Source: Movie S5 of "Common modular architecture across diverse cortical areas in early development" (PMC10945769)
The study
The authors record spontaneous neural activity with calcium imaging in young ferrets (postnatal days 21-24, about 7 to 14 days before eye and ear canal opening) and compare sensory areas (visual, auditory, somatosensory) with association areas (prefrontal, posterior parietal).

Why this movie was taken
It is the example recording for primary visual cortex (V1), one of five movies, one per area. Neurons express the calcium sensor GCaMP6s from an injected virus (AAV1, hSyn promoter). The cortical surface is filmed through a cranial window by widefield epifluorescence, in a quiet dark room, under light isoflurane anaesthesia, with no stimulus. Single panel, grey scale, shown as ∆F/F (change in fluorescence over baseline): brighter means more calcium signal, pooled over local groups of neurons; single cells are not resolved. Acquired at 15 Hz; the movie shows 10 s in real time (151 frames). No clock is printed. White scale bar 1 mm.

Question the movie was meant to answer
How is spontaneous activity arranged across the surface of V1, and how does that arrangement change over time?

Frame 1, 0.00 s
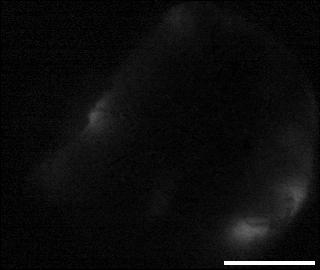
The system is the upper layers of a young ferret's V1: excitatory neurons linked mainly by local connections, inhibitory interneurons, and input from the thalamus. In other work, the long-range horizontal axons that later join distant columns are still to emerge at this stage (PMC12160389). One to two weeks before the eyes open, patterned vision is largely absent, yet this cortex fires in modular bursts; retinal and thalamic input may trigger some of them, but their correlated structure persists when feedforward input is removed (PMC8654369), so local recurrent circuits probably shape them. When neurons spike, calcium enters and GCaMP6s brightens; the sensor decays over hundreds of milliseconds or more, so each frame blends current firing with its recent past. Widefield imaging pools cell bodies and neuropil, so the unit seen here is a local population. With no stimulus and light anaesthesia, the recording asks which populations become active together and whether the grouping changes.

At this moment most of V1 is quiet. The broad centre sits near baseline, while a few populations, each a few tenths of a millimetre across, are modestly active along the margins: two neighbouring ones on one side and a smaller one on the opposite side, with only a trace of signal between. One frame cannot tell whether these groups are starting to fire or whether their calcium is decaying after an earlier event.

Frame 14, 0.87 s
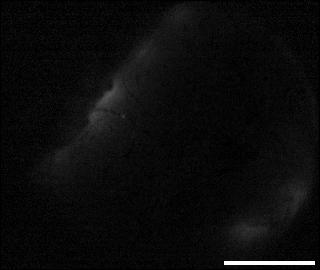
The two neighbouring populations on one margin are falling silent, which answers the question left by the first frame: their calcium was mostly left over from an earlier event. They dim steadily and together over about 0.9 s, each in place, with no signal moving into the tissue between or beyond them. That fits neurons that have stopped firing while calcium is cleared and GCaMP6s slowly releases it.

The opposite margin fades too until about 0.7 s, then brightens within roughly 0.13 s. The rise covers more than the original patch: a band along that edge, about 2 mm long and strongest near the old patch, with a blood vessel now showing as a dark line across it. A fast rise after a slow decay suggests a new burst, probably recruiting neighbouring neurons through recurrent excitation or shared thalamic input. Slight brain movement could also brighten an edge, so the next frames must show whether it grows. Central V1 stays quiet.

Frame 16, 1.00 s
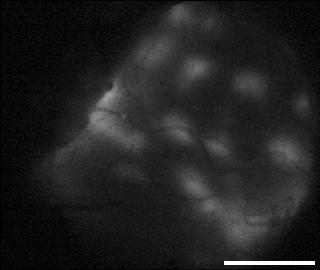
V1 has erupted into a widespread, modular burst: within about 0.13 s, neurons across several millimetres become active as separate local groups, not as one sheet. The edge band leads, then faint patches appear in the previously silent centre by 0.93 s, and by 1.00 s more than a dozen populations are bright. Most are about 0.2-0.35 mm wide and lie 0.3-0.6 mm from their nearest neighbour, with weaker signal between them, part of which may be neuropil or scattered light. Movement is now an unlikely cause of the edge brightening.

The edge leads by only about 0.05 s; the distant groups then rise in place almost together, though some lag by a frame, so no simple travelling front is visible. Very fast spread could be missed at 15 Hz. One population that had just been fading on the far margin fires again. In other work on young ferret V1, uniform drive is turned into such patterns by short-range excitation with wider effective suppression, even with the thalamus silenced (PMC11109213). That is probably happening here, with thalamic input a possible trigger.

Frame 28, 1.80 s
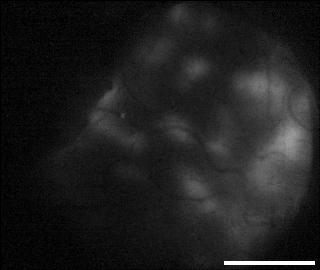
V1's first burst ends, and a second, more local one starts before its calcium has cleared. The first burst peaks near 1.13 s, then its populations dim in place until about 1.67 s without spreading or merging. The fixed layout suggests that one set of local circuits was recruited briefly and then stopped firing, with the fade largely reflecting calcium clearance and slow GCaMP6s decay.

By 1.80 s, within about 0.13 s, neurons along the far margin become active over roughly 0.7 by 1.5 mm, while the opposite edge keeps dimming and the central groups show no clear refiring. The new pattern is not a replay: it recruits tissue that was quiet between the earlier patches, and the brightest group is displaced about 0.2 mm from its predecessor. Groups there are broader and partly joined. Probably a local input or recurrent excitation ignited this region, favouring neurons less fatigued by the first burst, though one frame cannot show whether it will spread or sharpen.

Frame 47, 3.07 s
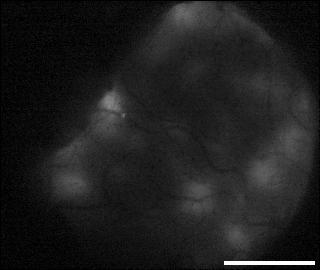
V1's second burst steps inward from the far margin, then activity appears at other, distant places. The margin groups were first; neurons about 0.5 mm away reach half their rise 0.09 s later, and a population roughly 0.8 mm beyond that about 0.03 s after them, while the margin itself stays bright and signal between the groups is weaker. Local recurrent excitation, relayed from group to group, probably recruits them, while inhibition keeps them separate. All peak near 2.00 s and then dim in place through 3.07 s, a slow decay that fits calcium clearance after a brief volley.

Between about 2.53 and 2.80 s, neurons on the opposite edge fire as a compact group, together with a pair of small groups about 1 mm away that the first burst left largely quiet; both places are still bright at 3.07 s. By then two more regions, about 2.5 mm apart, have also brightened, although the diffuse rim glow near one could include movement. The centre stays quiet, with no visible wave crossing it. Shared thalamic input, or coupling through chains of local connections, could link such distant groups; this movie cannot separate them. Successive bursts thus draw on different sets of populations here.

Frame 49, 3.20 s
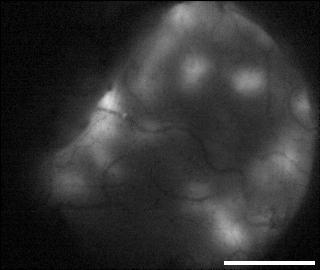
V1 ignites a third burst, again widespread and modular, within about 0.13 s, and it largely returns to places that fired in the first burst two seconds earlier. The faint rim activity at 3.07 s now looks mainly like its leading edge, not movement: by 3.13 s it has become a band about 1 mm long, while one compact interior population lights up. A second, about 0.6 mm away, becomes strongly active only by 3.20 s. Both are roughly 0.3 mm wide with much dimmer tissue between them, and both sit within 0.1 mm of first-burst groups; a small group on the far margin also refires in its old place. Fixed local circuits, not random spots, are probably being recruited again.

The second burst's populations are passed over: their calcium signal merely persists while neurons about 0.3 mm away fire. Synaptic depression could explain this, as could different input. Recent firing does not exclude a site, however, since the margin group that fired at 2.6-2.8 s intensifies and elongates, and so does the small group that had lit by 3.07 s on the opposite side.

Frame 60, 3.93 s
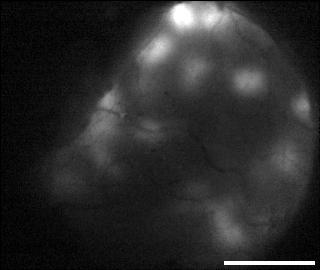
V1's third burst develops in stages: while the interior populations lit at 3.20 s strengthen for about another 0.2 s and then fade, neurons at one end of the window are recruited after them. A group at the tissue edge brightens first, by 3.33 s. By 3.47 s a compact population about 0.5 mm away has fired, and by 3.60 s another about 0.3 mm to the other side is strong. This staggered order suggests excitation relayed between neighbouring groups, though separate, slightly delayed thalamic inputs could produce it too.

The 0.5 mm group emerges from within a diffuse band present at 3.20 s; the rest of that band gains only slightly until about 3.47 s and then dims. Broad, weak drive has become focal activity, as expected if local recurrent excitation amplifies one site while inhibition holds back its surroundings.

A small population beneath a vessel also brightens by 3.33 s. From about 3.67 s V1 mostly fades in place, at the pace of calcium and GCaMP6s decay, with the late-recruited groups remaining brightest and most of the centre still quiet. The edge group saturates the display for several frames, so its own peak is hidden.

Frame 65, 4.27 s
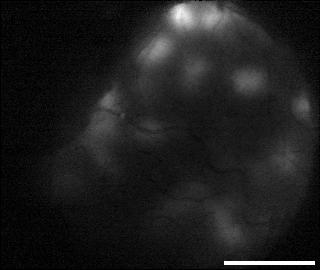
V1 is falling silent between bursts. Over about 0.33 s nearly every population recruited in the third burst dims in place, each keeping its outline and its spacing from its neighbours. The decline is smooth, and it includes populations that fired at different stages, with the late-recruited group at the tissue edge still the brightest. That fits neurons that have largely stopped spiking while calcium is cleared and GCaMP6s releases it; a little residual firing cannot be excluded. No signal moves into the quiet centre, so the modules are fading where they formed, not passing activity on. Synaptic depression, inhibition or loss of thalamic drive could each have ended the burst.

One weak exception lies beside the elongated margin group: a diffuse band of tissue roughly 0.5 mm long holds its signal, or rises slightly, from about 4.13 s while its surroundings fade. Neurons there may be starting to fire, but the change is too faint to call a new burst.

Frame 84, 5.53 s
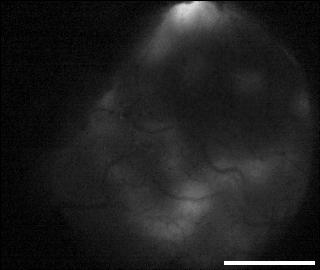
V1 goes from fading third-burst signal to a fourth burst, which recruits mainly tissue the third burst had left weakly active. Most third-burst modules keep fading in place until 5.13 s, including the weak band noted at 4.27 s, so that was not the start of a burst. The exception is the late-recruited edge: from about 4.6 s neurons between its two groups fire, their signal nearly doubling by 5.20 s and joining the groups into one, with signal reaching along the margin. Vessels and tissue outlines stay still, so this is renewed firing, not movement.

Between 5.20 and 5.40 s, neurons in the opposite half fire broadly. By 5.53 s they form a beaded chain about 1.5 mm long, with a faint branch toward the interior. Its parts rise together, so no spread along it can be resolved. Its two brightest parts lie within about 0.2 mm of second-burst groups, while the interior modules of the first and third bursts stay quiet; only the chain's broad tail is largely new. V1 thus seems to be returning to its second-burst set, which had rested for more than three seconds. Recovered local circuits or a repeated thalamic input could explain that.

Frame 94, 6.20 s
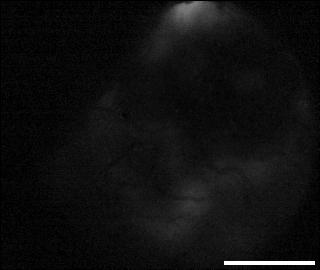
V1's fourth burst ends without spreading beyond the tissue it recruited. The chain is strongest at the start of this interval, dims slowly until about 5.73 s, then falls faster, but at 6.20 s it still holds a little under half of its signal. Its populations fade in place, and the weak surrounding signal falls with them, so the diffuse drive has probably ended too, leaving mainly calcium clearance and GCaMP6s decay. Head, arm and broad tail decline at nearly the same rate; the brightest group stays visible longest mainly because it started highest, so there is no sign that one part stopped firing first. A vessel crosses that group, so part of the beading noted at 5.53 s is vessel shadow dividing one population, not separate modules.

The late-recruited edge also dims, keeping just over half of its signal although its neurons peaked about 0.3 s before the chain. Stronger calcium loading or a little continued firing could explain this small difference. The interior modules lose nearly all of their third-burst signal and do not refire, so this burst stayed regional.

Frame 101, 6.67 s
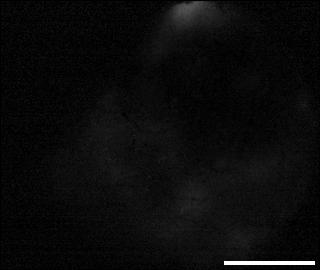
V1 passes through the quiet interval after its fourth burst, broken by a weak but real lift of activity. The chain keeps dimming in place for almost 0.5 s, its brightest group reduced to about a quarter of its peak and the arm toward the opposite side nearly gone. The edge population also declines, but slowly and without spreading, and it is still the strongest signal. Because it decays smoothly, lingering calcium from a heavier volley now seems more likely than sustained firing, though some residual spiking remains possible.

At 6.53-6.60 s, signal rises in several places within one or two frames: along a broad stretch of the side margin, by nearly half, and in a patch about 0.2-0.3 mm wide roughly 0.7 mm from the chain's main group. Decaying calcium cannot produce this, and the deep interior keeps falling, so small groups in the half used by the fourth burst probably fire briefly. The lift stops growing by 6.67 s. It is far smaller than a burst and does not sharpen into modules, perhaps because the drive stayed too weak for recurrent excitation to take over.

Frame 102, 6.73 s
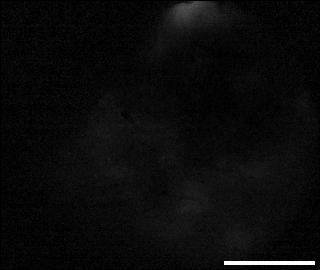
V1 did not visibly change over this single 0.07 s step: no population clearly ignites, and the edge group is still by far the strongest, in the same place and with the same outline. One frame interval is too short for much decay of GCaMP6s, so steady signal cannot distinguish lingering calcium from weak continued firing.

What remains is not uniform. The chain's main group, the faint patch about 0.7 mm from it, a patch in the chain's weak arm and the broad side margin all sit slightly above the upper interior, which stays near baseline. This patchiness suggests that local populations, not just noise, carry the residual signal. The patch and side margin noted in the last interval persist but neither grow nor sharpen beyond frame-to-frame flicker. They could be weakly driven neurons below the level at which recurrent excitation takes over, or leftover calcium; a new burst has not been shown.

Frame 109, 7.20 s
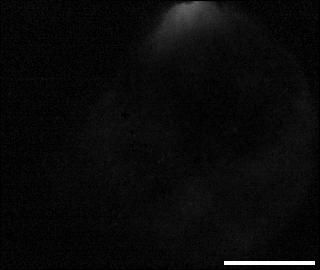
V1 ends its quiet interval at the tissue edge, where neurons in and beside the late-recruited group begin firing again. Until about 6.93 s the remaining populations mostly fade in place. The edge group then starts to rise at about 7.07 s, and by 7.20 s its strong signal reaches roughly 0.2-0.3 mm along the margin into tissue that had been only weakly active. GCaMP6s decay cannot produce such growth, so this is probably new spiking, with local recurrent excitation or fresh thalamic input recruiting the neighbours. A faint, thin rim along the window also appears, so slight movement may add to the signal, but would not easily explain such a local gain.

The chain's main group, the faint patch near it and the side margin all keep dimming, each losing about a third of its signal, so the weak lift at 6.53 s was not the start of a burst. The deep interior stays quiet, and whether this local ignition becomes widespread is still open.

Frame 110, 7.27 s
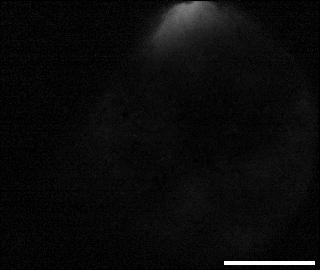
V1's edge population is now clearly firing: within a single 0.07 s step its signal rises steeply, roughly doubling along its inner flank. This settles the ambiguity at 7.20 s in favour of new spiking, because calcium decay cannot produce a rise and slight movement would not easily brighten about 0.7 mm of tissue this strongly while the rest of the window stays still.

Neurons are gaining signal mostly within the region that had already ignited, with the lit area reaching perhaps 0.1 mm further inward and a weak skirt along the margin. Part of that halo may be scattered light from the brighter core, so recruitment of new neighbours is not certain. The group is broad and has not split into modules, as expected early in a burst if diffuse drive precedes local competition.

Elsewhere the chain, side margin and interior show no clear change, so any trigger, thalamic or recurrent, is so far acting locally.

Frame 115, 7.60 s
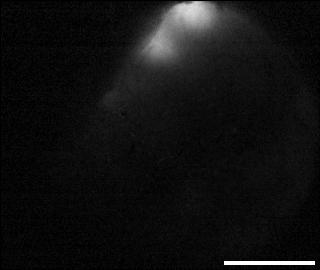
V1's edge population splits into two distinct modules, starting the fifth burst in two steps. From 7.27 to about 7.47 s its neurons hold a broad signal that rises only slowly, by about a fifth in the core and somewhat more at the far end along the margin. By 7.53 s the far end of that band strengthens clearly, and within the next 0.07 s two compact groups about 0.5 mm apart flare, leaving a dimmer bridge between them. The slow phase suggests that diffuse drive kept neurons partly active until local recurrent excitation took over at two sites, with inhibition probably restraining the tissue between. This supports the order suggested at 7.27 s, broad first and modular later, although two separate thalamic inputs could also produce it.

At 7.60 s a faint third patch appears about 0.8 mm further along the same margin, with only weak signal between, so recruitment may be skipping along the edge; one frame cannot confirm it. The fourth-burst chain stays near baseline and the deep interior stays quiet, so the burst is still regional.

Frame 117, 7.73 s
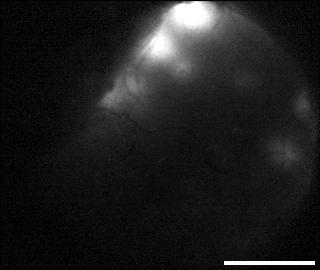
V1's fifth burst turns from regional to widespread within about 0.13 s. By 7.67 s neurons in the faint third patch fire clearly, confirming recruitment along the margin, and a neighbouring patch about 0.25 mm inward rises with them. Vessel shadow may account for some of the division between these two. A faint shoulder about 0.35 mm inward from the second module becomes a distinct small group by 7.73 s.

By then two populations roughly 0.6 mm apart also appear across the window, 1.5-2 mm from the main edge modules, at sites that fired in the first and third bursts. The tissue between stays dim and no continuous front crosses it. Long-range horizontal axons are not yet established at this stage in other work (PMC12160389), so relay through local circuits, or thalamic input timing both sides, is a likelier cause; neither is visible here.

The two founding modules keep intensifying until their cores saturate the display, so early firing is not yet curbed. The faint bridge and general glow around them probably include scattered light. The deep centre remains quiet.

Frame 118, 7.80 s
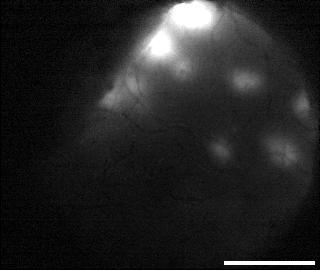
V1's fifth burst now recruits interior tissue that had been quiet since the third burst: within one 0.07 s step, two compact populations, each about 0.2-0.3 mm wide, ignite between the edge modules and the far-side groups. One grows from a faint trace already present at 7.73 s; the other was essentially silent then. They lie about 0.8 mm apart and roughly 0.7 mm from their nearest far-side neighbours, with only weak signal between them. Neither site is new. The first fired in both the first and third bursts, the second in the first burst only, so V1 is reassembling an earlier set of modules with some members left out.

The interior fires after tissue on both sides of it, so a simple front travelling from the edge does not fit. More likely, weak widespread drive, thalamic or relayed through local circuits, reaches many sites nearly together, and each ignites once local recurrent excitation takes over, while inhibition keeps its surroundings low.

Neurons at the far side keep gaining signal and the founding modules' saturated cores widen slightly, whereas the patches further along their margin are levelling off. Much of the wider haze may be scattered light. The tissue beyond these interior groups, away from the founding edge, remains quiet.

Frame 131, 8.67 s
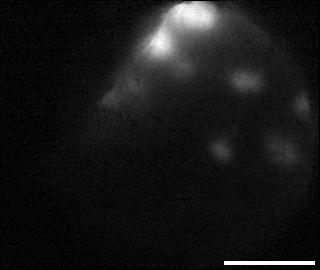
V1's fifth burst peaks and then shuts down without recruiting any further modules. Between 7.80 and about 8.0 s, neurons already engaged gain signal: the two interior populations brighten in place and the founding modules' saturated cores widen, nearly joining. From about 8.1 s onward the signal turns to decline, slowly and smoothly, with each population keeping its outline and position. Growth over roughly 0.2 s followed by a much longer fade fits a brief volley, then calcium clearance and GCaMP6s decay.

The fade is close to uniform. The patches further along the margin, the far-side groups and the interior populations have all lost about half of their peak signal by 8.67 s; the interior ones keep slightly more, as expected from peaking about 0.1 s later, so longer firing need not be assumed. The founding modules fall out of saturation only near the end, consistent with the heaviest calcium load, though their true peaks are hidden. The haze between modules drops too, as scattered light or neuropil signal would. Tissue beyond the interior groups never joins, so even this widespread burst selected only part of V1, probably limited by inhibition or by where input arrived.

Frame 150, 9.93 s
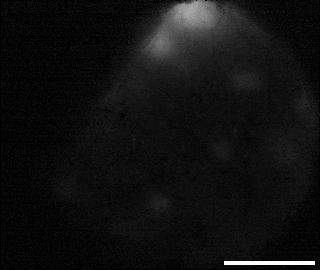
V1's fifth burst fades toward baseline, while weak, separate events recruit tissue that burst had spared and briefly revive one of its founding modules. The interior and far-side populations dim smoothly in place for over a second, as expected once spiking stops and calcium clears, and are nearly gone by 9.93 s.

Beyond the interior groups, a small margin patch lights at about 9.2 s, where neurons had also fired near 2.7-3.1 s, with a faint general lift around it. By 9.53 s a compact population about 0.25 mm wide has fired roughly 1 mm from it. Both persist over several frames and then the margin patch weakens, so this is small but real activity that does not ignite a wider burst. The 8.67 s note's limit therefore applies only to the fifth burst: these neurons can fire.

At 9.67 s the founding module at the tissue edge stops fading and brightens by about a quarter over roughly 0.2 s, while its partner 0.5 mm away keeps dimming. Decaying calcium cannot do this, and the tissue does not visibly shift, so its neurons are probably firing again. Weak thalamic or local input to rested circuits could explain the new groups, but not this recently active one, so recent firing does not prevent reactivation.

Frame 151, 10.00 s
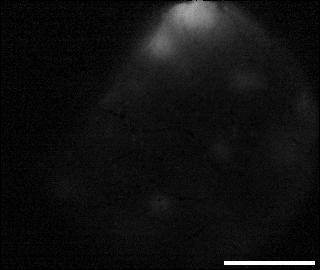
V1 did not visibly change over this last 0.07 s step: no population ignites, and those recruited by the fifth burst keep their places and outlines, with at most a slight dimming. The two founding modules still hold most of the remaining calcium signal, about two seconds after the burst peaked, and the brighter one owes part of it to its renewed firing near 9.7 s. The interior and far-side groups, and the compact population from the weak late event, are only just above baseline. That late population has not recruited its neighbours, so its drive probably stayed below the level at which recurrent excitation takes over. One frame is too short to separate slow GCaMP6s decay from weak residual firing.

The movie therefore ends in another quiet interval. V1's bursts have been brief and modular, from regional to widespread, with no simple travelling front. Their membership was not arbitrary: the first, third and fifth bursts shared many sites, and the second and fourth shared others. Local excitation held in check by inhibition probably sets the spacing, but this recording cannot separate that from patterned thalamic input.

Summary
V1 before eye opening works here as a set of local populations, each a few tenths of a millimetre wide, that fire together in brief bursts without visual stimulation. GCaMP6s reaches its peak in about 0.2 s after recruitment, then decays with a time constant near 1 s as calcium clears. Widespread modular bursts began near 0.9-1.0 s, 3.1-3.2 s and 7.1-7.8 s. Regional activity at 1.7-3.1 s stepped inward from one margin and then appeared at the opposite one; renewed firing at one tissue edge (4.6-5.2 s) preceded a fourth burst at 5.2-5.5 s, which recruited a chain in one half. Quieter intervals came between, with a weak lift at 6.53-6.60 s. The fifth burst started as diffuse edge activity (7.07-7.47 s), split into two modules (7.60 s), then engaged the far side (7.73 s) and interior (7.80 s), peaking near 8.0 s. Weak local events followed at 9.2-9.5 s, one edge module refired at 9.67 s, and the movie ended nearly quiet. Local excitation restrained by inhibition probably shapes the modules, perhaps triggered by thalamic input; neither input nor inhibition was measured.

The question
Spontaneous activity in V1 is modular: separate active populations, mostly 0.2-0.35 mm wide and 0.3-0.8 mm from the next, with weaker signal between them, as at 1.00, 3.20 and 7.80 s. Each burst recruits its populations almost together or in steps over 0.1-0.3 s, with no simple travelling front, and they then fade in place. In other ferret recordings, too, only a minority of events fit a linear travelling wave (PMC12160389). The participating set changes between bursts, but not at random. The first, third and fifth bursts share sites (pattern correlations about 0.5, where chance rarely exceeds 0.2), the second and fourth share others (0.5, chance up to about 0.3), and the two groups overlap little or avoid each other. The movie answers clearly that activity is modular, changes over time and revisits sites. It answers only partly whether spacing is regular and which populations reliably fire together, because 10 s contains about five bursts.

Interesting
First, V1 returns to the same sites in recurring combinations. One interior population fires in the first, third and fifth bursts; a neighbour joins only the first and third, another only the first and fifth. This could mean fixed modules join a few preferred coalitions, as in the repeated motifs reported elsewhere (PMC12160389), perhaps precursors of later functional columns. Fairly sure of the reuse; the precursor idea is a guess for this animal. Test: correlation maps from long recordings, compared with orientation maps in the same animals after eye opening.

Second, diffuse activity sharpens into modules (7.27-7.60 s; also 3.20-3.47 s). Local competition could amplify broad drive; uniform optogenetic drive does yield modules in this cortex (PMC11109213). Moderately sure of the sequence, less of the cause. Test: faster imaging and local GABA-A block.

Third, the two groupings alternate, so each is used again only after two or more seconds. Fatigue of the last set could do this, but so could changing input. Low confidence: there are only five bursts, and edge groups refire sooner. Test: recruitment probability against time since last firing, with and without thalamic silencing.

